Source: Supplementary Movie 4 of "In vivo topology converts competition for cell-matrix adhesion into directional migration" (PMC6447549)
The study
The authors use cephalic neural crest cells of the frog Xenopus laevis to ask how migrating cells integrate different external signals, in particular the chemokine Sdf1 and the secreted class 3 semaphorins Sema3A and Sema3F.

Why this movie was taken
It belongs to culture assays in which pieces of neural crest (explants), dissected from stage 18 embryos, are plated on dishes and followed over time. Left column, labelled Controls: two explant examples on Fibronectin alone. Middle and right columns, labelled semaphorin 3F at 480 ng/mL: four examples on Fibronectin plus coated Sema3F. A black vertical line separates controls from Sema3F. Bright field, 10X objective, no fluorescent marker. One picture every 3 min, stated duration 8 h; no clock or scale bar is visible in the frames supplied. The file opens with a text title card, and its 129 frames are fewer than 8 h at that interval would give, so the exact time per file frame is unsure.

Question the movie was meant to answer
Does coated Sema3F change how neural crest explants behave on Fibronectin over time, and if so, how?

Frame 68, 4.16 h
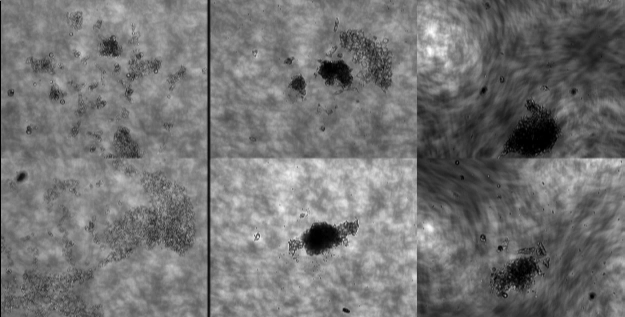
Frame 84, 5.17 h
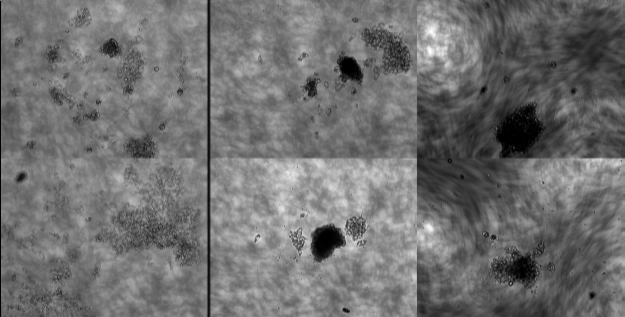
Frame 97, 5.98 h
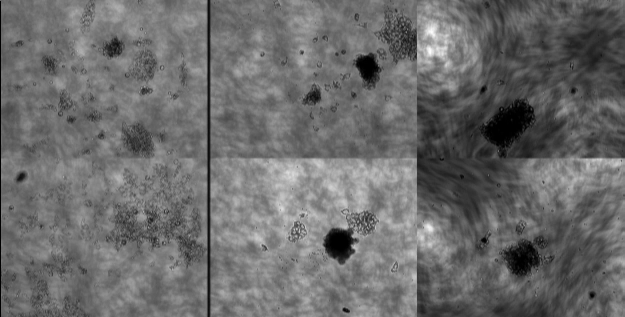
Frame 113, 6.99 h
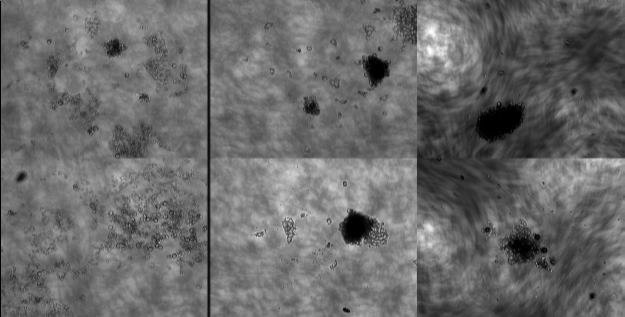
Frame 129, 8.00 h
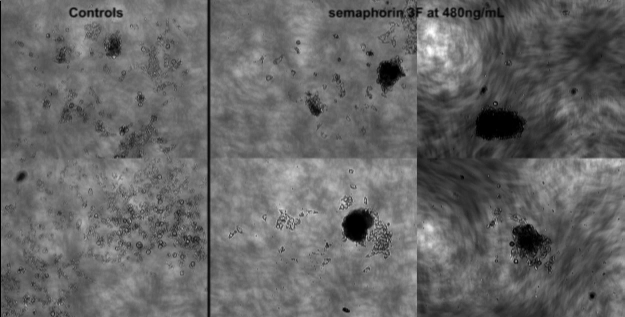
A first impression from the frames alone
The piled-up core follows the departed sheet across a gap without flattening. Seen: after the connecting bridge breaks near frame 68, the compact core shifts steadily toward the side where the sheet left, by more than its own width by frame 129. The small knob that pinched off earlier moves much less and in a different direction. The core trails a tapered tail around frames 110 to 121 and then draws it in. The notes mention the drift but not its directed, long-lasting character. Established: neural crest cells attract one another through C3a. Inference: the core may be chasing the sheet by co-attraction, be pulled by thin unseen cell links, or relax along residual adhesions. Motion of a mass that cannot spread would mean that failed flattening and failed migration are separable.

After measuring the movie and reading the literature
A piled-up crest mass moves without spreading
In one of four frog neural crest pieces on semaphorin 3F, a compact core that never flattened moved about two of its own widths, first toward the sheet of cells that had left it and later off that line, while other compact pieces in the study also moved without a departed sheet.

What cannot be tested comes first: no C3aR block, sheet removal, or view of the underside exists in these files, so the cause is open, and the event itself is one core of four Sema3F explants.

The motion is real. After its flat sheet walked off, the dark upper-middle core moved 53 px net between frames 68 and 129, about two of its diameters, nearly straight (0.92), with its dark area staying small. The background shifts by at most 0.4 px. The knob moves 29.5 px down and right. A tail is seen at frames 104-121.

'Follows the sheet' holds early only. The core's heading matches the bearing to the sheet at frames 68-80 (median cosine 0.98), less so at 80-95 (0.90) and 95-106 (0.63). Afterwards it heads right and slightly down while the visible sheet is up and right, about 70 deg away. 'Across a gap' also needs care: cells bridge or occupy it until about frame 98, so contact could have helped during the fastest phase.

Do compact masses need a sheet to move? Not always. A Movie 3 explant on Sema3A, among loose single cells only, moved 2.63 diameters in 60 frames, and the lower-right Sema3F explant 1.34. By that measure 6 of 10 tracked masses passed one diameter; the others wobbled or stayed. Two other cores that lost a sheet or large mass did not follow it (0 of 2), but both were on Sema3A, one with Sdf1, and one was watched for only 20 frames.

Evidence the other way: the core that lost a sheet moved furthest of its four, its early aim is good, and the lower-middle core came back into contact with its own daughter cluster. I therefore put persistent undirected cluster movement at about 50%, C3a-type co-attraction at 30% and pulling by cells in the gap at 15%.

The paper uses this experiment for explant area and single-cell tracks (Fig. 3; Fig. 5; Supplementary Fig. 3) and says semaphorin-exposed explants often detach. I found no description of core displacement. Both candidate behaviours are known: isolated Xenopus crest clusters displace randomly or disperse, and paired ones attract through C3a. What remains is small: in these few explants, failure to flatten did not prevent movement as a group. Many cores, with and without a shed sheet and with C3aR block, would decide it.

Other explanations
C3a co-attraction toward the sheet, about 30%: established between Xenopus crest explants about 500 um apart (PMC3272547); for it, early heading, the longest travel of the four, and the lower-middle core meeting its daughter cluster; against it, late misalignment and 2 of 2 non-following cores under other coatings.
Pull by cell links, about 15%: cell row seen at frames 76-80 and cells in the gap to about 98, during the fastest phase (20.9 px in 80-95); against it, about 20 px more after frame 105 with no link resolved. Thin links could be below resolution.
Relaxation or tail recoil, about 5%: the tail is drawn in, but movement spans 60 frames with a stall at 95-105 and renewed motion.
Stage drift or tracking artefact, <1%.

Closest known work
PMC3272547 (opened by passages), nearest: Xenopus neural crest clusters cultured alone 'disperse radially or displace randomly'; two explants about 500 um apart move toward each other, C3a/C3aR dependent. Same species, cell type and both candidate behaviours. Differs: no semaphorin and no compact core leaving its own sheet. Left as new: only that compact, non-flattening masses on semaphorin can still displace.
PMC8714065 (opened by passages): explants on Sema3A/3F fail to disperse; single-cell speed falls, directionality unchanged; no core displacement in the passages read.
PMC6447549 (source, opened).
PMC7012813 (search listing only): chase-and-run model of crest and placodes.
Spontaneously moving cell aggregates on adhesive substrates are a lead from memory; searches 26 and 34 did not find the paper.

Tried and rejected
My earlier wording that other cores move 'as far' was too strong and is withdrawn: in diameters only Movie 3 60 ng/mL bottom exceeded the main core, and pixel scales may differ between movies. Early sheet masks merged texture or loose cells and were replaced by a check, still with a halo (gaps under about 5 px uninformative). Movie 2 sheet mask filled the panel and was discarded; that sheet was judged by eye. Whole-panel texture tracks in a check failed; its 'M3 60 bottom' dark track locked on the border; a check replaces them, though Movie 3 60 top touches the edge in 81 of 96 frames. Weak or unmoving in a check: Movie 2 60 bottom 0.93, Movie 3 30 top 0.83, Movie 3 60+Sdf1 small core 0.76 diameters. LL and UR specks not tracked reliably. Best-window values favour movement by choice of window. Stage drift rejected. Pixel size unknown, so no micrometre speeds.

